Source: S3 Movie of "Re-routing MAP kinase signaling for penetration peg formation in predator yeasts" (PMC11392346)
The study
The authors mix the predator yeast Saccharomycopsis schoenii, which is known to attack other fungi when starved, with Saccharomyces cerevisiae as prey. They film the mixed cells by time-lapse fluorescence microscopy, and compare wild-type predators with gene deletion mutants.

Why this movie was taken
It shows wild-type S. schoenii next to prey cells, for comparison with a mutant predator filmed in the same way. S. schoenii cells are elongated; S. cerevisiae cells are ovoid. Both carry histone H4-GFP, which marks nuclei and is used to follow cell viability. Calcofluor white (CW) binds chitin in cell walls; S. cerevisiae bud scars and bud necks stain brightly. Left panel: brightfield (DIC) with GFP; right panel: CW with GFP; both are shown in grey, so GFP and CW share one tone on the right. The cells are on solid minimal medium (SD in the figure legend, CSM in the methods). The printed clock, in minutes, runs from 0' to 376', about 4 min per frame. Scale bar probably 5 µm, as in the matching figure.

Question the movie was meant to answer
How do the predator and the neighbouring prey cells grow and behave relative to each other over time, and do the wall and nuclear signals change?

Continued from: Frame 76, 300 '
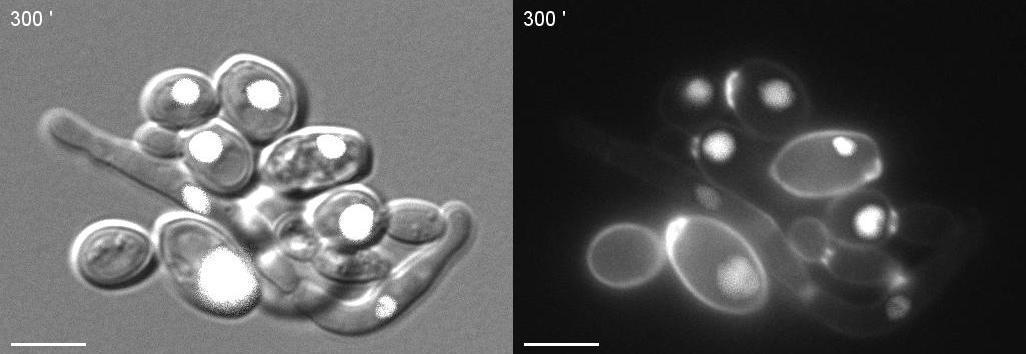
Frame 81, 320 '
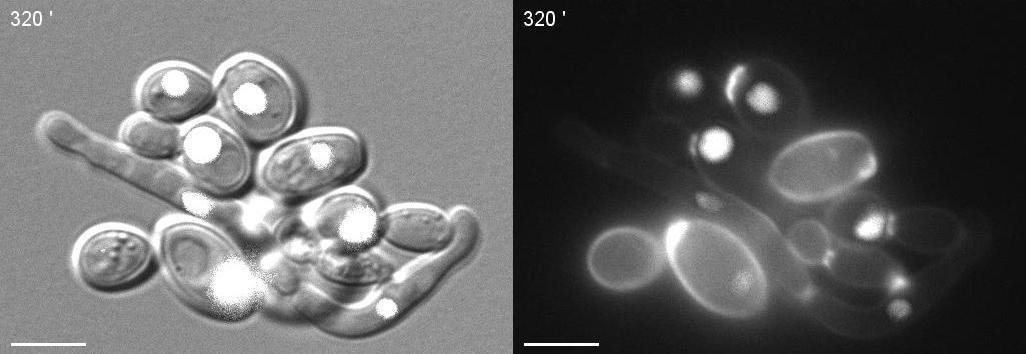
The prey around the predator stay alive while *S. schoenii* holds its second hook. The bud flanking the dead pair now lies inside the curve of the predator's front tip, which shifts outward about 0.7 µm through slow growth or pushing by the bud. After about 20 minutes in this position no chitin spot or wall breach is visible there, so contact with the tip is not by itself an attack.

The strongly calcofluor-stained prey and the large mother both seem to lose their nuclei in the calcofluor view at 320', but both remain bright in the brightfield-GFP view. Focus has shifted: their walls blur and haze covers their nuclei as the predator's nuclei and the kill-site chitin sharpen. The first cell's coarse cytoplasm keeps stress possible, but it stays full. The large mother's nucleus now lies at the edge of her outline, and its haze spills past it toward the rounded mid-cell bodies.

Prey growth continues: the smaller daughter's bud enlarges beside the predator's rear flank. Both this bud and the hooked one remain anucleate, with the mothers' nuclei near their necks, still consistent with a stage before segregation. *S. schoenii* stays binucleate.

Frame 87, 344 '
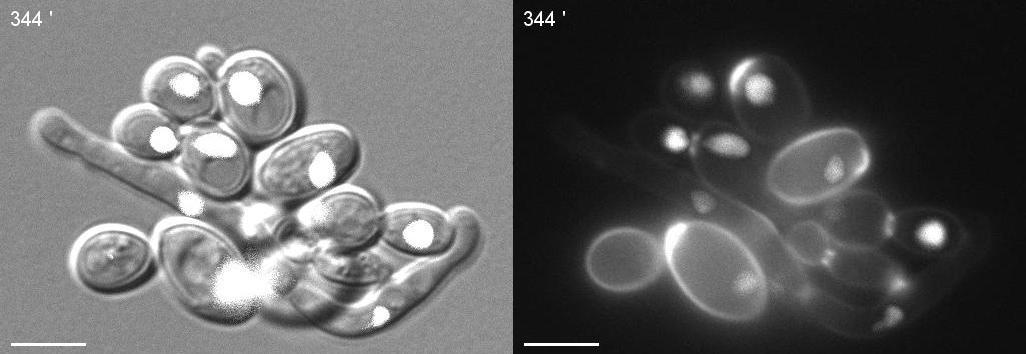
Two more prey pairs segregate their chromosomes while touching the predator, so contact with *S. schoenii* still does not stop prey mitosis. In the prey flanking the dead pair, H4-GFP stretches toward the neck at 328', spans it at 332', and lies as a compact bud nucleus by 336'. The mother's share is only a faint haze, probably out of focus. This bud is the one held in the predator's hooked tip, yet no chitin spot appears there. In the smaller daughter, the nucleus elongates along the mother-bud axis at 336', threads the neck at 340' and forms two masses by 344'. Passage through the neck within one or two frames fits spindle elongation in anaphase.

A new small bud emerges between the top two cells from about 332', next to the chitin scar, probably from the scar-bearing mother rebudding axially.

The large mother's H4-GFP reaches up to about 2 µm past her outline from 324', as a second lobe at 328', only on the side of the rounded mid-cell bodies. Simple blur should spread evenly, so chromatin may be entering a hidden bud, or a predator branch nucleus may lie there out of plane. Her visible bud has no nucleus, and the strongly stained prey keeps its own.

*S. schoenii*'s rear pole gains perhaps 0.4 µm, while its front nucleus stretches along the filament by 344', possibly through movement or early mitosis.

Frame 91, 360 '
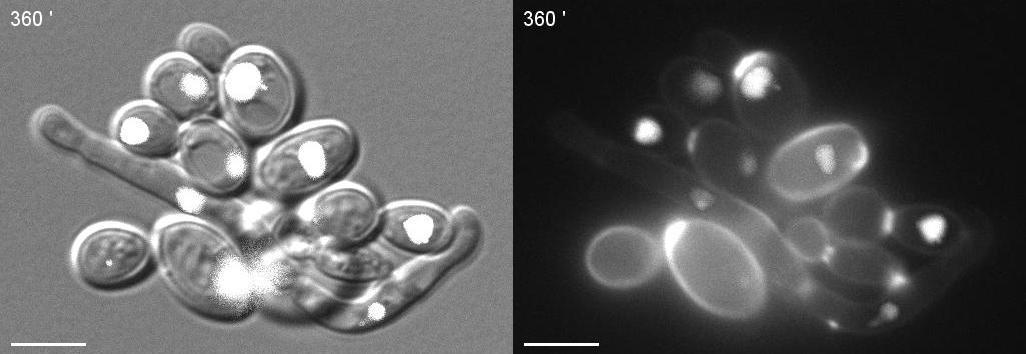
The prey pairs are moving from chromosome segregation towards cell separation beside the predator. In the smaller daughter, the two H4-GFP masses move apart, the bud's rapidly to its far half by 352' and the mother's more slowly away from the neck, which confirms completed segregation. Its neck chitin, two spots until 356', becomes a continuous bar by 360', as expected when a primary septum closes the ring after mitosis, although tilt could also join the spots.

The new bud between the top two cells enlarges quickly. The scar-bearing mother's chitin patch becomes two-part and her nucleus ends against it, supporting axial rebudding beside the old scar.

*S. schoenii* does not lengthen. Its front nucleus trails a thin tail rearward, longest at 352' and shorter by 360', but it stays a single mass, which weakens early mitosis and suggests pulling or movement. A new calcofluor spot, faint at 352–356' and bright by 360', appears on the predator's outer, convex side behind that nucleus, where the tail points. This may be a branch or septum site; no prey is visible against it, so a second attack is unlikely. The large mother's nucleus is hidden by calcofluor haze at 360' but remains bright in the brightfield view, with H4-GFP still extending past her outline.

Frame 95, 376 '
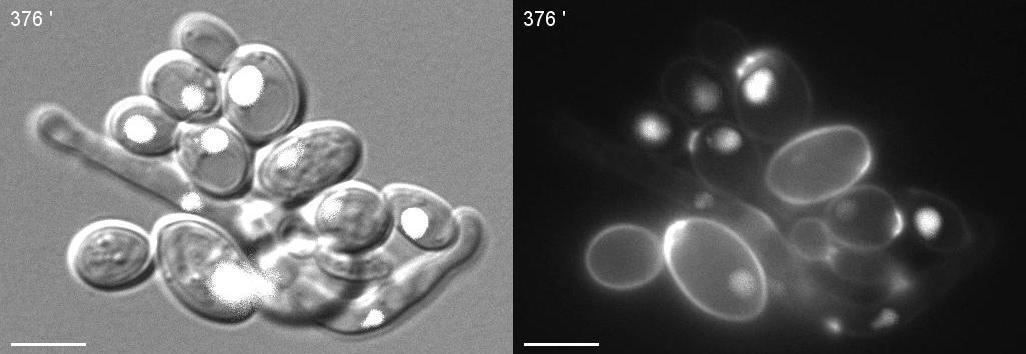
The prey beside the kill are finishing a division, while *S. schoenii* stays nearly still. In the pair flanking the dead cells, the bud tilts away by 372' and the neck chitin becomes a crescent on the mother's edge, as expected when cell separation leaves the bud scar on the mother. A faint H4-GFP nucleus in that mother at 376' supports completed segregation. Its daughter still lies in the curve of the predator's front tip, alive and without a chitin spot at the contact, so this second hook has not become an attack.

In the smaller daughter, the nucleus stays far from the septum until 368', then lies near it by 372–376', facing its bud. This is probably post-mitotic repositioning, perhaps toward the next axial bud site. The new bud between the top cells enlarges, still without a visible nucleus.

The strongly stained prey's nucleus fades at 368' and brightens again by 376', so death remains unsupported. The large mother keeps her nucleus, with H4-GFP still extending toward the mid-cell bodies.

*S. schoenii* keeps two nuclei, and its convex-side chitin spot persists without an obvious branch. The film thus ends with one clear kill and surviving, dividing prey around it.

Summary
*S. schoenii* kills locally, at its growing tip, probably by penetrating the prey wall. From 0' to 68', the predator extended one pole and hooked around the end of a budded *S. cerevisiae* cell. A calcofluor-bright spot appeared at this contact at 72–76', while the prey's nucleus was still intact. By 88' the H4-GFP had collapsed and the spot had nearly doubled in signal; by 100' the H4-GFP was gone. The mother and bud shrank together by 116', as expected if they shared cytoplasm, but their walls remained standing. Feeding is known from other work and was not visible here.

The predator's tip then grew past the corpse until about 204'. Its single nucleus divided at 180–188', a probable chitin septum formed between the two by 204', and rounded bodies, probably buds or branches, rose at mid-cell. Tip growth later slowed, but by 300' the tip had hooked around the bud of a second prey and stayed there to the end without a kill. Nearby prey kept budding and segregating chromosomes (148', 276', 332–344'), even against the predator. Apparent losses of nuclear signal in other prey were focal or hidden by calcofluor haze, and I saw no second clear kill.

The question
The movie answers it clearly for one attack and partly overall. Frames 68–100' show the order: tip contact, local chitin signal, then loss of prey H4-GFP while neighbouring nuclei stay bright. Frames 116–376' show lasting death of that mother-bud pair, predator growth and nuclear division, and continued division of several neighbours. The wall signal therefore changes locally before death; it does not spread through neighbouring prey. The movie cannot show whose chitin forms the spot, whether a peg crossed the wall, or whether prey nutrients fuelled the predator. It follows one predator in one focal plane at a time, so it gives no killing rate and, alone, no comparison with the mutant.

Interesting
1. The killing-site chitin appears 12–16 minutes before nuclear collapse and persists to the end. A review describes the predator's peg as chitin-rich (PMC13608737), but a collar or prey repair is also possible. I am confident of the timing, not the source. Test: tag chitin synthases separately in each species, or use chitin-synthase mutants.

2. The same predator tip hooked two prey with different outcomes: the first showed chitin within minutes and died, while the second was held from about 300' to 376' with no chitin spot, and divided. The predator had fed or grown in between, so hooking may be separable from attack and hunger may gate the second step. Confidence is low to moderate, with one predator. Test: score many contacts by site and time since feeding, with and without methionine.

3. The two prey with the strongest wall staining never completed a visible division: one did not bud, and the other's bud gained at most small fluorescent specks, while weakly stained neighbours divided. The second cell's H4-GFP later reached past its outline, so a hidden division is possible. High chitin may mark age, wall stress or arrest. The sample is tiny and staining preceded the attack. Test: film prey without predators in z-stacks, scoring bud scars, wall-stress reporters and spindle markers.

